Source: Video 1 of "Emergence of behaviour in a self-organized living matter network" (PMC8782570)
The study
The authors film the slime mould Physarum polycephalum, a giant network-shaped single cell, and break its rhythmic tube contractions down into spatial patterns to ask how these relate to growth and locomotion.

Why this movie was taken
It is the raw bright-field recording of one trimmed network on 1.5% agar, made from fused microplasmodia. There is no fluorescent marker; pixel intensity along the tubes reports how dilated they are locally. The network is first filmed undisturbed, then a food stimulus (a pellet of heat-killed HB101 bacteria) is placed close to it, near its upper edge. Single panel. The printed clock runs from min -83 to min 26; zero appears to be when the food was applied, though the caption does not say so. Recorded at one frame every 3 s; the file seems to hold fewer distinct images, roughly 15 s apart if evenly spaced. Scale bar 1 mm. The paper gives the usual contraction period as about 100 s.

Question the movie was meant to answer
How do the tubes and the outline of the network behave over time, and does anything change, and where, when food is placed nearby?

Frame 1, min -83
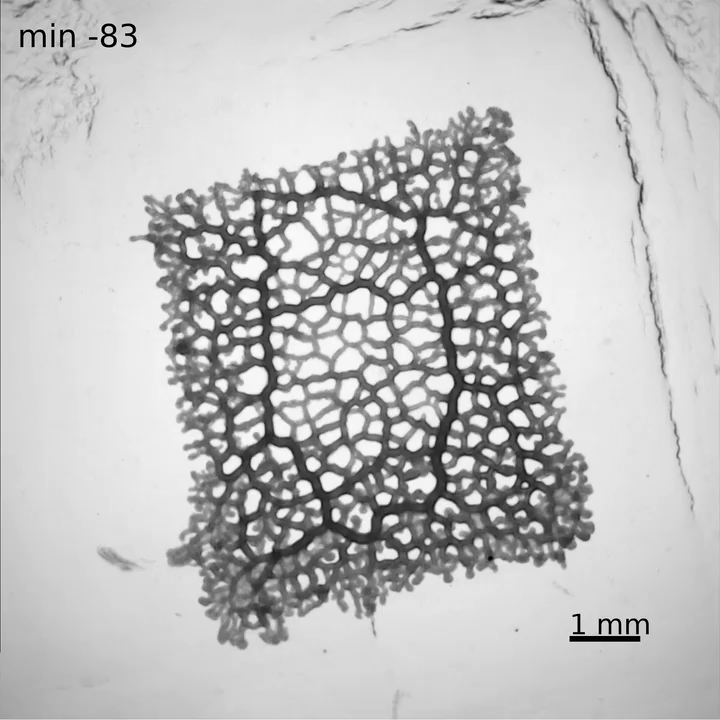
This network is one giant *Physarum* cell, formed when microplasmodia fused, so all its tubes share a single cytoplasm containing many nuclei. From other work, each tube has a gel-like, actomyosin-rich wall around fluid endoplasm. The wall contracts rhythmically, here with a usual period of about 100 s, and phase differences between regions shuttle the endoplasm back and forth, carrying nutrients and signals and pushing fluid into the advancing margin. Thicker tubes absorb more light, so darkness reports local dilation.

The cell already has a hierarchy: a few wide veins form a closed frame with a cross-link, finer tubes mesh the interior, and a dense fringe of short, blunt-ended branches surrounds them. Wide veins offer far less resistance to flow, so this frame probably carries most long-range transport. The outline is still nearly rectangular, a legacy of trimming, but the lobed tips suggest that the cut edges have sealed and begun to regrow on all sides. The fringe is bushiest at three corners, while the future food-facing edge is mostly sparse apart from its one bushy corner.

No food is present yet, so this is the undisturbed baseline. A single frame cannot show contraction or flow; the experiment asks whether a local food cue reorganises both tube activity and growth.

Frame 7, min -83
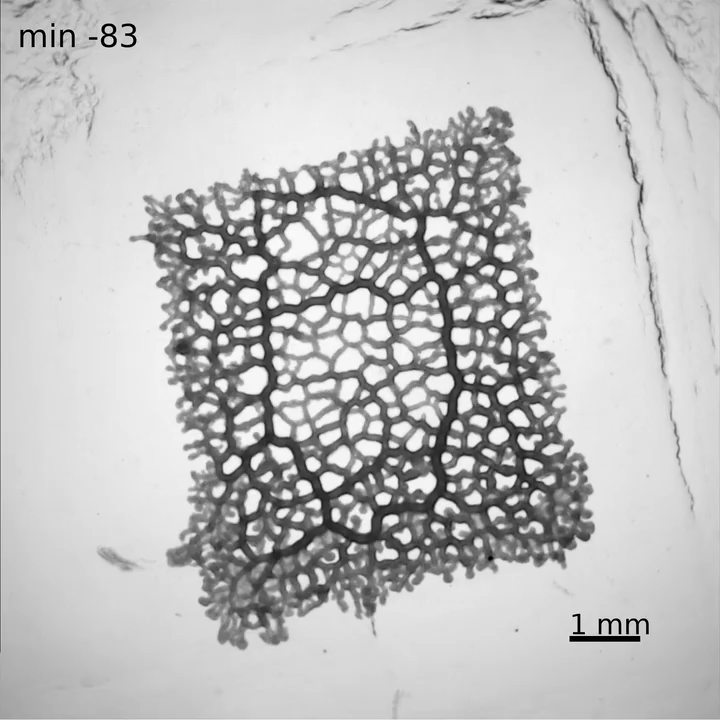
The cell keeps its network and outline unchanged here while its tubes begin to show their contraction cycle. The clock has not left min -83; about 15 s have passed, a small part of one usual contraction period. Every vein of the frame, the cross-link and the fine interior meshes keep the same connections, and no fringe tip has clearly advanced or retracted.

The cross-link and the frame vein on the future food-facing side darken slightly, while the bushy corner beside that side pales slightly. This would fit the cross-veins relaxing and filling while that corner contracts, but the step covers only a fraction of a cycle and gives no flow direction.

The stability of the layout fits a separation of timescales known from other *Physarum* work: actomyosin contraction changes tube calibre over tens of seconds, whereas growing, pruning or permanently widening a tube takes many minutes to hours.

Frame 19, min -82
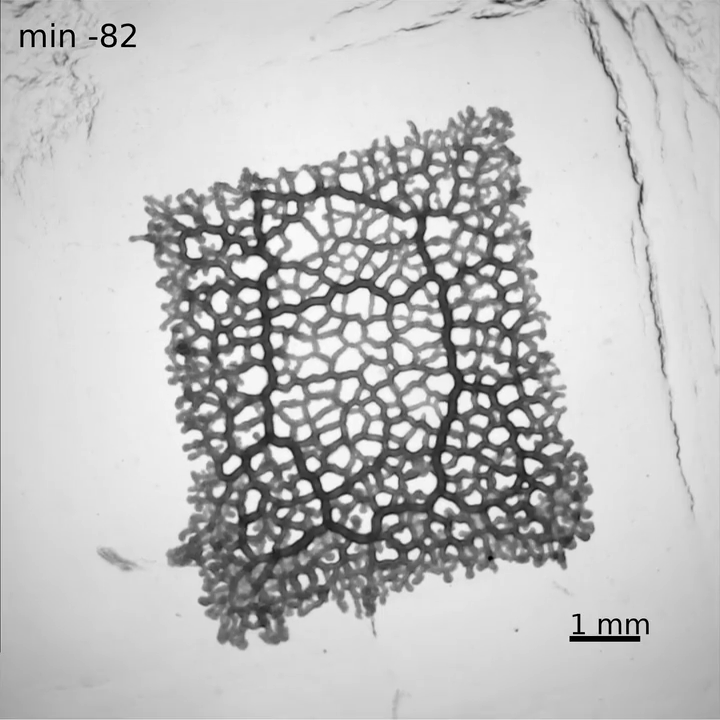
The cell is pulsing across its width: one flank fills while the other empties. Over about 30 s the short branches of the left flank and of the bushiest corner, at the end opposite the future food-facing edge, become darker. Those of the opposite flank, which carries the other two bushy corners, become paler, most clearly toward the corner on the food-facing side. The swing in the bushiest corner is about half of the change it shows over a full cycle, so this is real tube breathing.

The likeliest cause is that actomyosin walls contract on one flank while those on the other relax, so endoplasm shifts sideways through the mesh. Darkness shows where volume changes, but not the path taken by the fluid.

Every major vein, the cross-link and the fine interior loops keep their connections, and the marginal tips hold their positions. The interval is less than one usual cycle, so the filling may reverse; lasting widening would need the darkening to persist over several cycles.

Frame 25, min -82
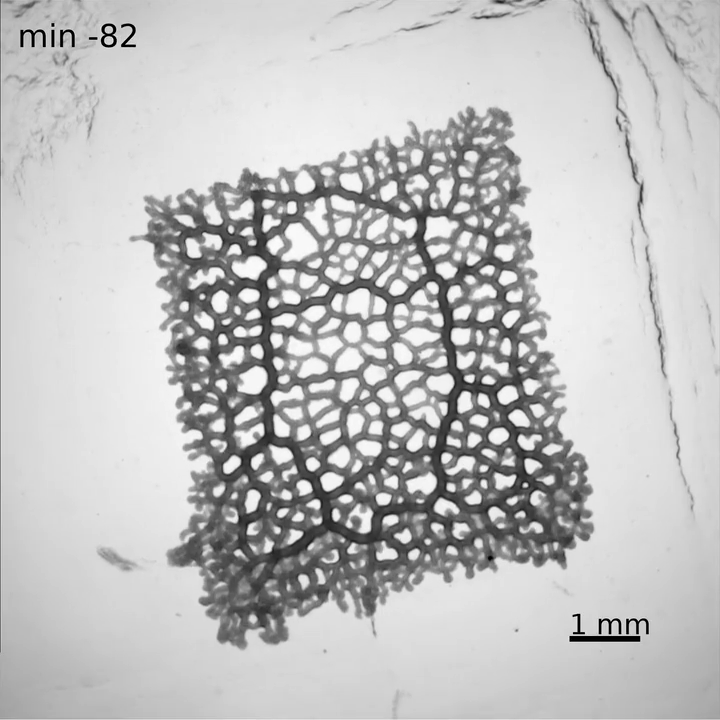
The cell now constricts its main veins together. Within about 15 s both long veins, the vein at the end opposite the future food-facing edge, and most clearly the food-side vein and the cross-link all become paler, without losing any junction. This is a coordinated phase of wall contraction, since the agar around the cell keeps its brightness, and it is reversible in principle because actomyosin can relax as quickly as it tightens.

The side branches of the flank with the two bushy corners go on paling, while the bushiest corner at the opposite end stays dark and full. Endoplasm leaving the frame has probably gone into the small tubes of the mesh, though darkness cannot trace it.

The blunt tips along the margin hold their positions, so the cell moves fluid between regions with no visible net transfer toward any edge.

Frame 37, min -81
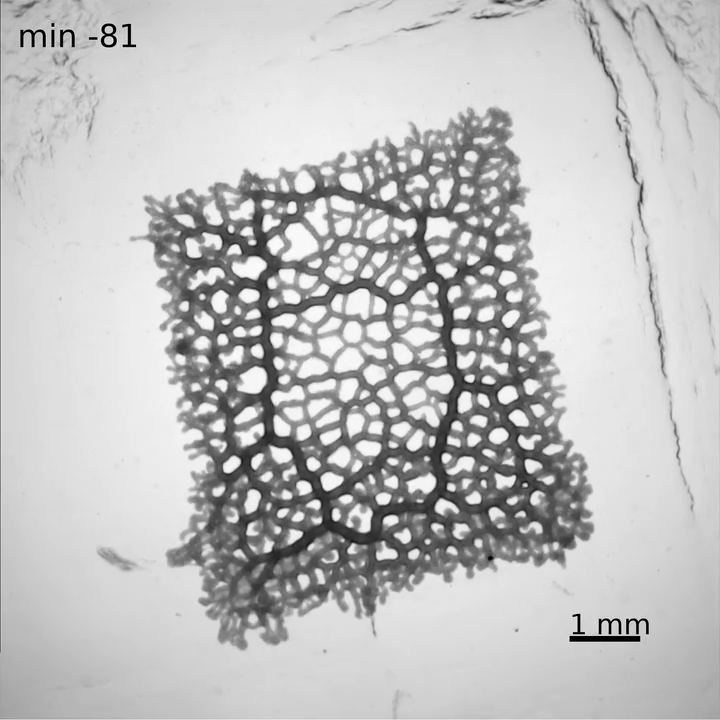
The cell empties much of its fringe: at the bushiest corner, on the end opposite the future food-facing edge, along the flank beside it and at the other bushy corner of that end, the short branches become paler and slimmer, so the gaps between them open up. The bushiest corner had been full moments before, so this is its half of the oscillation turning over. The wide frame vein feeding that corner keeps its darkness, which argues against a simple change in illumination.

The likeliest cause is a contraction phase, with actomyosin walls squeezing endoplasm out of the branches and back into the network. The opposite flank, especially toward the bushy food-side corner, stops paling and darkens slightly, so some of the volume has probably crossed to that side; the rest may be spread thinly over many tubes.

The blunt tips stay where they were and every junction persists, so the branches lose volume without retracting or being pruned. The interval is only about 30 s; refilling of the same branches would confirm the oscillation.

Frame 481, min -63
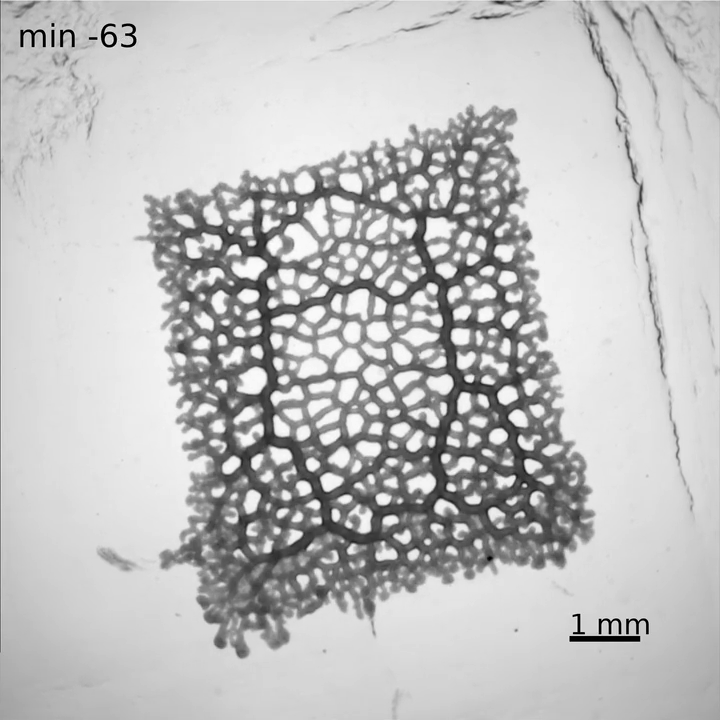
Over about 18 minutes, many contraction cycles, the cell has begun to remodel and grow slowly without food. Tips at the bushiest corner have become rounder and darker, and the foremost have advanced by roughly 0.1-0.2 mm. Other fringe tips, including those at the bushy food-side corner, have also become knobbed. The branches that paled earlier are full again, so that paling did not lead to pruning.

The cell also sends blunt buds into some open loops. The clearest swells from a short hooked branch into the large loop beside the long left-flank vein, just behind the future food-facing edge. It persists through a whole cycle, so it is growth rather than momentary filling. Where a bud meets a tube, it could fuse and subdivide the loop.

Meanwhile, averaged over a cycle, the frame vein at the bushiest end is slightly paler, whereas a side vein on the opposite flank has become slightly darker and more continuous. Endoplasm is probably being redistributed modestly between routes, though darkness cannot trace the transfer. The main frame and its cross-link remain, and growth still has no single direction.

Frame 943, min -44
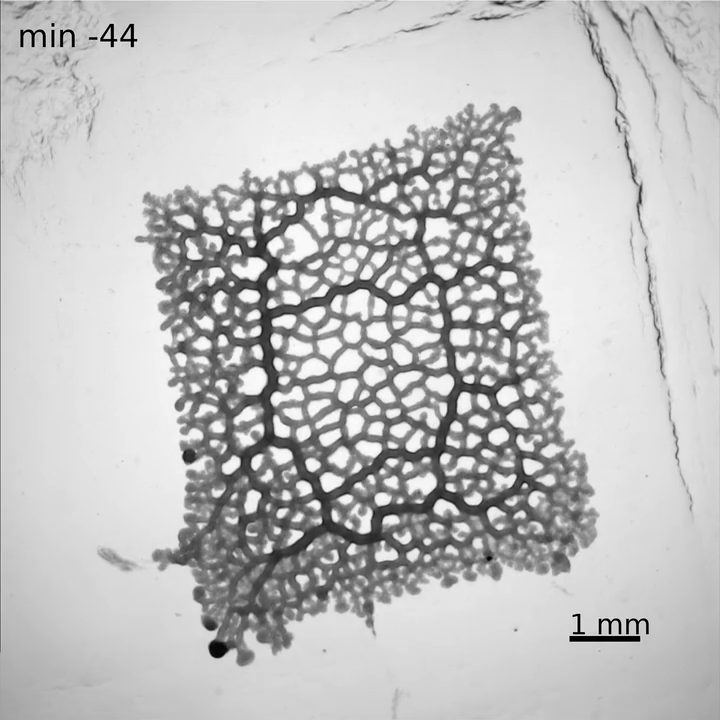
Some of the cell's tips are now swelling into rounded reservoirs instead of advancing steadily. Near min -52 several tips at the bushiest corner, and others along that end and the adjoining flank, darkened together; most have since emptied or merged. Two tips at the corner are now very dark spheres, the largest about 0.25 mm across, and a third sits on the flank. The two corner spheres stay swollen through a whole contraction cycle, and the third, which pales partway, keeps its shape. Pulsing pressure has probably pushed endoplasm into spots where the cortex is weak, faster than it drains back. The foremost corner tips have moved only about 0.1 mm, so storing volume has not yet become migration.

Inside, a diagonal tube near the bushiest end stands out as a second cross-link at this moment. Averaged over a cycle it is no darker or wider than at min -63, so it shows a filling phase against a paler mesh and not lasting reinforcement. The frame vein at the bushiest end is likewise about as dark as at min -63.

The fringe at that end fills and empties within roughly 100 s, supporting the oscillation inferred earlier. With no food yet, this remodelling is spontaneous.

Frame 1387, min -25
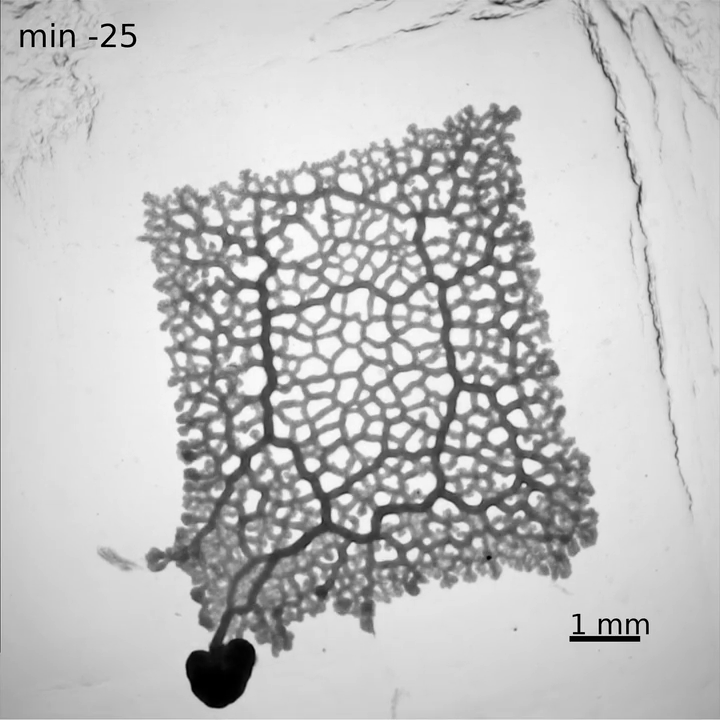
The cell has broken its symmetry without food: it has poured endoplasm into one corner. Where the largest dark sphere sat, a lobed, nearly opaque mass about 1 mm across now bulges roughly 0.6 mm beyond the former tips, away from the future food-facing edge. It inflated mainly between about min -40 and min -28, peaked near 0.75 mm² around min -27, and has now stopped growing. It stays swollen through whole contraction cycles, so this was net transfer, not a filling phase.

Two corner tubes have become distinct veins that merge into a single stalk feeding the mass. Probably a weak cortex let fluid in, flow established its feeders, and lower resistance then drew in more. The rest of the cell appears to pay: the original cross-link, the food-side frame vein, both long veins and many interior tubes stay paler throughout the cycle, without narrowing in outline, and the swollen flank tip has deflated.

Around the feeder veins, the corner's gaps have partly filled into a sheet, probably by branch fusion. The outline elsewhere has barely moved.

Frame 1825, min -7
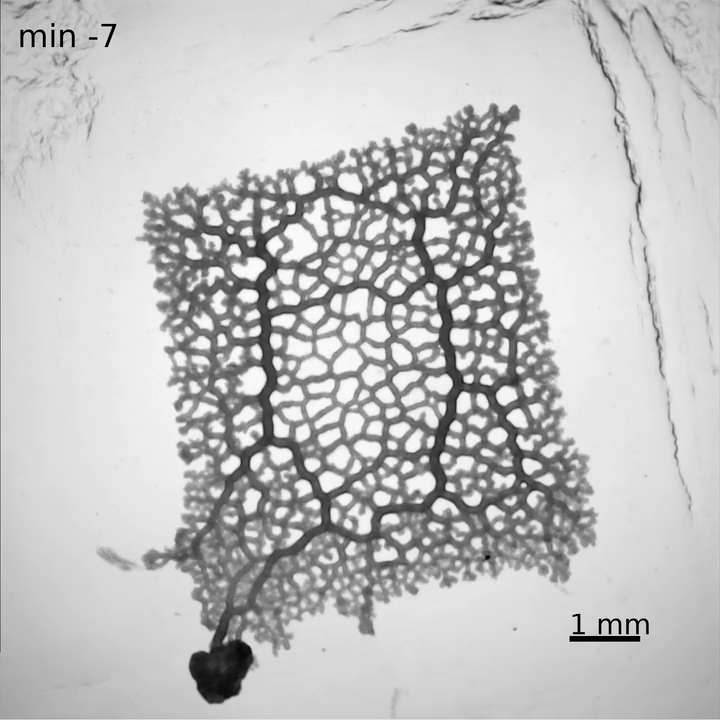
The cell has stalled its one-corner outgrowth after taking some of that endoplasm back. The mass lost roughly a fifth of its area soon after its peak, mostly by about min -20, and has since held nearly constant while pulsing. It is slightly less opaque and knobbly, but still by far the darkest part of the cell. Simple flattening would have enlarged its footprint, so it has probably lost volume. Perhaps a strengthened actomyosin cortex resists filling and squeezed fluid out. One of its two feeder veins has faded while the other persists, and small swollen tips along the same end have deflated.

The transport frame has recovered: both long veins are as dark as at the start or darker, and the original cross-link and the food-side vein have regained most of their darkness throughout the cycle, so their depletion was temporary. At the bushy food-side corner, tubes have sorted into distinct veins while neighbouring branches slimmed, as expected if stronger flow reinforces some routes at others' expense.

The outline has barely advanced there. Because the clock is still before zero, this rerouting is probably spontaneous, not a food response.

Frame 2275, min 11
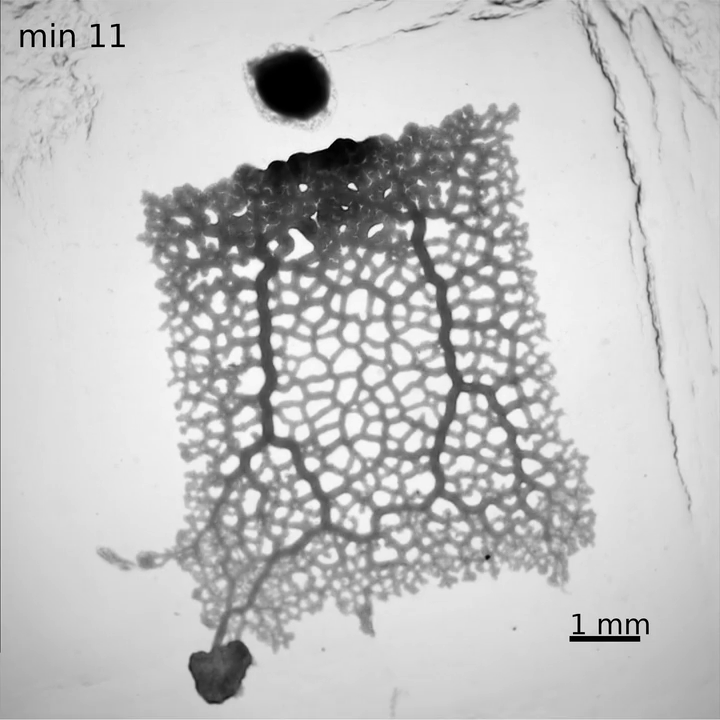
The cell has redirected its endoplasm toward the food. The pellet arrived at min 0, and about 2 minutes later the nearest stretch of margin, roughly 0.7 mm away, began to darken. Darkening then spread along the margin, reaching parts about 1.5 mm from the pellet by min 4-5. That margin is now a thick, nearly opaque, scalloped front, and the tubes behind it have swollen until most loops closed, so the food-side vein disappears into a sheet. This persists through a whole cycle, with the front fullest when the bushy food-side corner is palest and partly draining as that corner refills, so net accumulation rides on continued shuttling.

The rest of the cell appears to pay: its fringes, interior mesh and former outgrowth are paler, and the original cross-link has lost about half its darkness. The two long veins stay the most distinct tubes, probably as main supply lines.

The front has advanced about 0.2 mm, up to 0.4 mm at its foremost lobe, has nearly stopped since min 9-10 and has not touched the pellet. The spread outward from the nearest point suggests a diffusing cue that softened the cortex and let pressure fill it, as modelled for the onset of chemotaxis (PMC6478327). Disturbance from placing the pellet could contribute. The veins of the bushy food-side corner have faded, so proximity to food outweighed that earlier bias.

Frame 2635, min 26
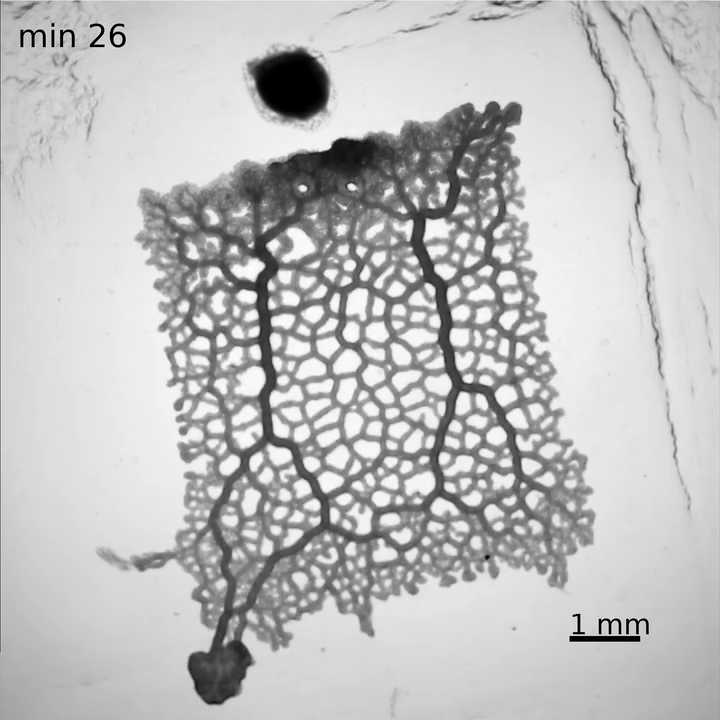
The cell has partly reversed its surge toward the food and is rebuilding transport veins. The swollen sheet behind the food-facing margin has thinned to a paler, granular film, leaving one compact dark reservoir near the pellet that stays swollen through a whole cycle; the margin itself has not drawn back. Fringes at the opposite end have partly refilled, so some endoplasm was probably exported rather than merely spread thin. Perhaps a locally softened cortex has regained contractility; fading disturbance from pellet placement could also contribute.

At that end the former outgrowth has gained a second supply vein, clear by about min 17. It runs up the flank to the long vein and joins the old stalk, so it replaces the earlier parallel feeder, which stays faint. The outgrowth itself has not darkened again.

Within the food-side region, the long veins now extend distinct branches into both corners and finer ones toward the front, as expected if flow concentrates into fewer channels. The bushy corner's prominent vein has returned, so food overrode that earlier bias only temporarily. The original cross-link has regained some darkness but remains indistinct.

The two ends still fill and empty largely in alternation. The front has scarcely advanced or touched the pellet: so far, food has reorganised volume and tubes much more than it has driven migration.

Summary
This *Physarum* network is one cell whose tubes share endoplasm. Rhythmic wall contraction shuttles fluid through the tubes, and uneven filling or resistance can turn shuttling into net transfer. From min -83 to -63 the frame of wide veins persisted while flanks and marginal branches alternately filled and emptied, with a period near 100 s, and slowly budded. By min -44 a few tips had become swollen reservoirs. Between about min -40 and -28 one inflated into a lobed mass about 1 mm across while other regions paled; it lost about a fifth of its area by min -20, and by min -7 the long veins had recovered. The food arrives at zero. The nearest margin begins to darken about 2 minutes later and the darkening spreads outward along the edge. The front advances in pulses to about 0.2 mm on average, up to 0.4 mm, by min 9-10, then holds short of the pellet. By min 26 the sheet behind it has thinned, leaving a reservoir, while veins toward the food-side corners stand out. Food therefore quickly redirected volume, probably through local cortical softening, but drove little locomotion.

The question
The movie answers this partly. Without food, the tubes pulse and the cell still remodels: min -83 to -63 shows subtle budding, and min -40 to -7 a large one-corner outgrowth and its partial withdrawal, so change alone is not evidence of a food response. After food, the margin facing the pellet thickens, its pulsation strengthens and the nearby mesh fills in, while distant fringes and the interior pale. By min 26 the surge has partly reversed; the rest of the outline has hardly moved. Timing, location and the outward spread from the nearest point strongly suggest a food response, but this is one cell, with no sham pellet. Brightness shows which regions fill and empty in turn, but cannot measure flow direction.

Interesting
1. The spontaneous outgrowth is still very dark at min -7 and pales mainly in the 10 minutes after food arrives, with nearly the same outline. Its endoplasm was probably drawn toward the food while a stiffened cortex held its shape (moderate confidence). Tracer particles in the feeder veins and indentation of the mass would test this.

2. The transverse cross-link fades twice: during the one-corner outgrowth, after which it recovers, and again after food, when it loses about half its darkness and regains only part by min 26. The food-side stretches of the two lengthwise veins lose much less after food, and a second lengthwise feeder opens to the old outgrowth. Flow along the food axis may favour parallel routes and starve transverse ones, but the first recovery shows that fading need not be permanent (the change is clear, the cause uncertain). Flow maps, and food placed beside a flank, would test it.

3. The onset of darkening follows distance from the pellet: about 2 minutes at 0.7 mm and 4-5 minutes at 1.5 mm. That is near or somewhat faster than free diffusion of a small solute in agar, so the cell may sense a dilute leading edge or a volatile cue, or may relay the response along its own margin; the placement disturbance is less likely to be the whole cause (low to moderate confidence). Sham pellets, varied distances and a diffusible dye would separate these.

